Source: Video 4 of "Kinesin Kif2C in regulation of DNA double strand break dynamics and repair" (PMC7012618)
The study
The authors ask whether Kif2C, a kinesin that depolymerizes microtubules, has a role in the response to DNA double strand breaks, using Xenopus egg extracts and human cell lines. Part of the work follows fluorescent DNA damage foci in living cells, comparing control cells with Kif2C knockout cells or cells given the Kif2C inhibitor DHTP or Taxol.

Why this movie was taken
It is an example from the live imaging of focus dynamics, apparently in human U2OS cells expressing EGFP-53BP1 (green), a marker of double strand breaks, with foci induced by 20 µM etoposide. The genotype and any added inhibitor are not stated for this clip. It is a small single-panel crop (60 by 64 pixels) with no printed clock or scale bar. Recordings of this type were spinning disk confocal stacks (63x oil, 0.5 µm steps over 6 to 8 µm), usually started about 5 min after the last treatment and taken every 3 min for one hour; figure images were shown as maximum projections. The timing of this file is not confirmed.

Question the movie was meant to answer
How do individual 53BP1 foci behave over time in number, size, brightness and position?

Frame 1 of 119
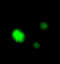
The system is a small patch of chromatin, apparently inside a living U2OS nucleus, where EGFP-53BP1 marks double strand breaks. Etoposide traps topoisomerase II after it has cut both DNA strands, and some of these trapped complexes become open breaks. From other work, ATM then phosphorylates H2AX around each break, MDC1 brings in RNF8 and RNF168, and 53BP1 binds the ubiquitinated, methylated nucleosomes, so one focus reports a modified domain far larger than the break itself. Because 53BP1 also self-associates, its foci can grow, fuse or split, and they dissolve as repair removes the marks. The study asks whether Kif2C, with microtubule dynamics, helps move and cluster these domains; whether this cell has active Kif2C is not stated.

Here 53BP1 has already assembled three separate foci, so damage signalling is under way. One holds much more 53BP1 than the others and is slightly elongated, perhaps because it contains several breaks or recently merged domains, though a single large domain would look similar and its centre is near saturation. The two smaller foci are much dimmer, probably younger, smaller or resolving domains. Unbound nucleoplasmic 53BP1 is not visible at this contrast, so the nuclear edge cannot be placed.

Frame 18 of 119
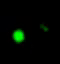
The smallest focus loses its 53BP1 and drops below detection near where it stood. It halves in signal first, and its last faint trace lies only about half its own width closer to the large focus, still well short of contact, so it probably dissolved rather than fused. This fits a resolving domain better than the younger one suggested earlier. Repair may have removed the ubiquitin marks that hold 53BP1. Simple resealing by the trapped topoisomerase is less likely, because in other work nearly all etoposide breaks reseal or stay hidden without triggering H2AX phosphorylation (PMC2689654), so a break with a focus has probably already been opened. A drift out of the imaged depth or bleaching of a weak focus would look similar.

The other dim focus also loses about two thirds of its signal and stretches, and now shows two faint lobes. Its domain may be splitting or loosening, though its shape varies between moments and this is close to the resolution limit.

The large focus stays bright and in place while becoming rounder. Self-associating 53BP1 could be relaxing into a compact body, as seen in other work on its liquid-like behaviour, but rotation of an elongated domain is also possible. Saturation hides any change in its 53BP1 content.

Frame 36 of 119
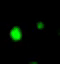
The large 53BP1 domain briefly extends a dim lobe, which is then no longer separate as the focus becomes taller along the same axis. A small neighbouring domain may have touched it and fused, since self-associating 53BP1 can coalesce. The focus could also have pushed out and reabsorbed part of itself, or a domain from another depth could have overlapped it. No separate focus is seen approaching, and the lobe exists at only one recorded time point, so its origin cannot be followed.

The dim focus gathers its two lobes into one compact body and regains about three times its lowest signal, returning to roughly its starting level. The splitting or loosening suggested earlier did not continue, and the recovery argues against steady dissolution, though refocusing could contribute.

Both foci later shift the same way with little change in spacing, so most of this movement is probably nuclear drift or rotation rather than movement toward each other. Two further foci begin to show at different edges of the crop, one before the other; they may be drifting or coming into focus rather than forming at new breaks.

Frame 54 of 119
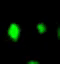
All the visible foci first gain signal together: the large domain's outline grows by about a fifth, and its neighbour and both partial foci at the crop's edges brighten in the same step. Separate breaks are unlikely to recruit 53BP1 in unison, so refocusing, nuclear movement or display scaling probably accounts for much of this. The second focus nevertheless gains far more than the large one, becoming more than twice as bright and nearly twice as large, which argues further against the dissolution suggested earlier; its modified chromatin may also be spreading or binding more 53BP1. It ends slightly uneven but with one unbroken core, so separate subdomains are not resolved now.

The large domain keeps changing shape, tilting, broadening and then elongating with tapered ends, without a visible merger or split. The earlier idea that it was settling into a compact round body therefore does not hold. Deforming chromatin or rotation of an elongated domain fits better.

The two main foci shift in opposite directions and end slightly farther apart. Shared drift cannot explain this; rotation, perhaps with local chromatin motion, could. The pair shows no clustering here, and microtubule forces cannot be inferred from this movement alone.

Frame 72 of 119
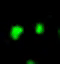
The two main 53BP1 domains move toward each other, reversing their earlier separation, and the gap between them narrows by roughly a third without contact. The large domain shifts toward its neighbour and also bends: its dim tail is lost, then it tilts and pushes out a blunt lobe on the facing side, leaving a notch. The neighbour moves the opposite way, so shared drift cannot explain the approach. Local chromatin motion, nuclear rotation or deformation could, and microtubule forces transmitted to the nucleus are possible but untested here. The notched shape suggests that the large focus holds linked subdomains rather than one relaxed droplet, although no incoming focus is seen.

The large focus also ends with about a fifth less signal and a smaller saturated core, a first hint that it is losing 53BP1. The second focus first dims, then becomes compact, and finally elongates and reaches its brightest level so far, so its gain continues but unevenly. The focus at the crop's side edge brightens and then fades out of step with it, so a single focus shift or change in display cannot explain both; local depth changes or 53BP1 exchange could.

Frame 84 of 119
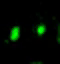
The two main 53BP1 domains separate again, so their earlier approach was not the start of fusion. The large focus first loses its blunt facing lobe, then narrows into a tilted rod and moves away as its neighbour shifts the opposite way. Retraction of the lobe widens the gap between them as well as the movement of their centres. This back-and-forth fits constrained chromatin motion or nuclear rotation and deformation better than sustained directed clustering, although briefly applied microtubule forces remain possible.

The large domain is also shrinking: it loses about a fifth of its area and signal, and most of its saturated core, while the second focus holds steady. This selective loss suggests that its 53BP1 is starting to unload, though tilting out of focus could contribute. It also shows a dim tail that is gone by the end, supporting linked, rearranging subdomains. Beside it, on the side away from the neighbour, a weak focus becomes more distinct. It was already separate while the tail was present, so budding from that tail is not shown; a new break gathering 53BP1 or a domain entering the imaged depth is possible.

The second focus becomes compact with a bright core, so its signal persists without evidence of net repair.

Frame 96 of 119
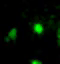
The large focus now loses much of its 53BP1 signal, more than half within this interval. Dimming first appears at one end while its core is still bright, then spreads through the whole body, which shrinks and is no longer near saturation. Its 53BP1 may be unloading as repair removes the underlying marks, though part of the domain may have left the imaged depth. General bleaching is unlikely because the second focus stays bright and broadens slightly and the partial foci at the crop's edges brighten, but nuclear tilt could produce these opposite changes.

The two main foci shift the same way with nearly constant spacing, so nuclear drift probably dominates here. The weak focus does not share that shift, and the large one comes to nearly touch it; fusion is not shown. This small domain persists and becomes clearer before its outline blurs.

Faint, patchy signal also appears around the second focus, possibly unbound nucleoplasmic 53BP1 or very weak foci, although it fluctuates and could reflect a change in depth or contrast.

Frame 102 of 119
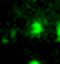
The formerly large focus keeps losing 53BP1 and is now a faint, narrow remnant almost where it stood. Its loss is selective: the second focus, the edge foci and the surrounding signal all brighten, so general bleaching or lower display gain cannot explain it. Repair probably lets the domain disassemble in place, although nuclear tilt carrying it out of the imaged depth remains possible.

The weak neighbouring focus brightens and moves away from the remnant. Their near-contact therefore did not lead to fusion, and the small domain may be governed by separate breaks.

Diffuse 53BP1 becomes visible around the second focus, with dark gaps that could include nucleoli. One dissolving focus would be too diluted to supply this much nucleoplasmic signal, so refocusing or display rescaling is more likely. These could also explain the brighter weak focus and the second focus's wider, brighter outline, which are not clear evidence of new 53BP1 recruitment.

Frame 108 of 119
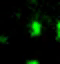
The formerly large focus now loses its last detectable 53BP1, and nothing remains where its narrow remnant stood. Progressive dimming and shrinkage before this point fit disassembly in place, probably as repair lets the chromatin marks be erased. Departure from the imaged depth is still possible. The weak neighbouring focus, only slightly brighter than the remnant just before, stays visible but dimmer as it moves to the crop's edge, which partly cuts it off. There is no sign that it absorbed the remnant, although so little 53BP1 might be hard to detect.

The diffuse 53BP1 signal fades again, so its earlier appearance was not a lasting rise in unbound protein. A general change in contrast cannot by itself have hidden the remnant, because it would have hidden the similarly weak neighbour too.

The second focus keeps a bright core while its halo recedes, so its earlier widening was not stable growth. It now looks taller, with a side foot, which fits rearranging subdomains. Its persistence beside a vanished domain suggests that individual damage domains resolve at different times.

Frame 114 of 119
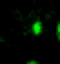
The second 53BP1 focus pulls into a single compact oval: its side foot is gone while its core stays bright. This domain has alternated between lobed and compact shapes throughout, so the change is probably another rearrangement or rotation of linked subdomains rather than repair of part of it. Its persistent core indicates that damage signalling continues here.

All the visible signal nevertheless weakens together: the second focus loses about a fifth, the partial foci at the other two edges lose more, and the surrounding haze fades. A shared change in depth, display or bleaching is more likely than simultaneous unloading of 53BP1. The weak neighbouring focus fades to a trace at the crop's edge. It was already moving that way, so it may be leaving the field, and loss of 53BP1 cannot be separated from departure.

No 53BP1 returns where the large focus vanished, now for a second recorded time point. This modestly favours disassembly over a brief excursion out of the imaged depth, without proving that its breaks were repaired.

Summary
53BP1 gathers on chromatin modified around double strand breaks, so each focus reports a damage domain and its loss suggests that the signalling marks are being removed. The file holds 20 distinct time points, each repeated for about six frames; at the usual 3 min spacing it spans 57 min, which is not confirmed. The movie opens with one large, bright focus and two dim ones. The smallest fades near where it stood by frame 18 (about 9 min). The second first weakens, then recovers, brightens strongly by frame 54 (about 27 min) and keeps gaining unevenly while changing shape. The large focus repeatedly changes shape. The two main foci approach by frame 72 (about 36 min), then separate by frame 84 without fusing. The large focus is at its largest around frames 42 to 54, loses signal gradually to frame 84 (about 42 min), then collapses by frame 102 (about 51 min) and is undetectable at frames 108 and 114. The second remains bright at frame 114. Neighbouring domains therefore follow different courses, probably reflecting local repair, although movement in depth could contribute. Etoposide reversal is a weaker explanation, since few etoposide breaks trigger damage signalling before the enzyme is removed (PMC2689654).

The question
The movie answers this partly. Number: three foci become two by frame 18; a weak focus, at most a trace around frame 48, is distinct beside the large one by frame 84 and has nearly left the crop by frame 114; the large one is gone by frame 108. Brightness and size: the large focus declines from about frame 60 and collapses between frames 84 and 108, while the second ends much brighter than it began. Some of that gain is shared by other foci (frames 42 and 102), so depth or display contributes; the large focus fades against this trend. Position: the main foci move modestly back and forth (frames 54, 72 and 84), with no lasting clustering. No clear fusion occurs: in the study's own fusion example two foci touch, merge into one elongated body and round up over several time points, which is not seen here. Saturation, clipped background and edge foci limit measurement. With one crop of unstated genotype and treatment, no effect of Kif2C can be inferred.

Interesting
1. The largest domain disappears while an initially dimmer neighbour persists. Focus size may not predict lifetime, perhaps because breaks differ in chromatin context or repair pathway. Confidence is moderate for the different fates, low for the cause. Tracking many foci in 3D with a second repair marker, then washing out etoposide, would test this.

2. The large focus bends, extends lobes and dims first at one end. It may contain linked subdomains that disassemble separately; in other work, irregular 53BP1 foci change shape and contain subcompartments with different 53BP1 mobility (PMC12461648). Rotation could look similar. Confidence is low to moderate. Faster super-resolution imaging with labelled chromatin would distinguish these.

3. The weak focus nearly touches the large one at frame 96 but is separate at frame 102. Proximity alone may not cause fusion; chromatin tethering could keep domains apart. Confidence is low, because they may differ in depth and the contact lasts one time point. 3D tracking with photoconvertible 53BP1 would show whether they touch or exchange protein.

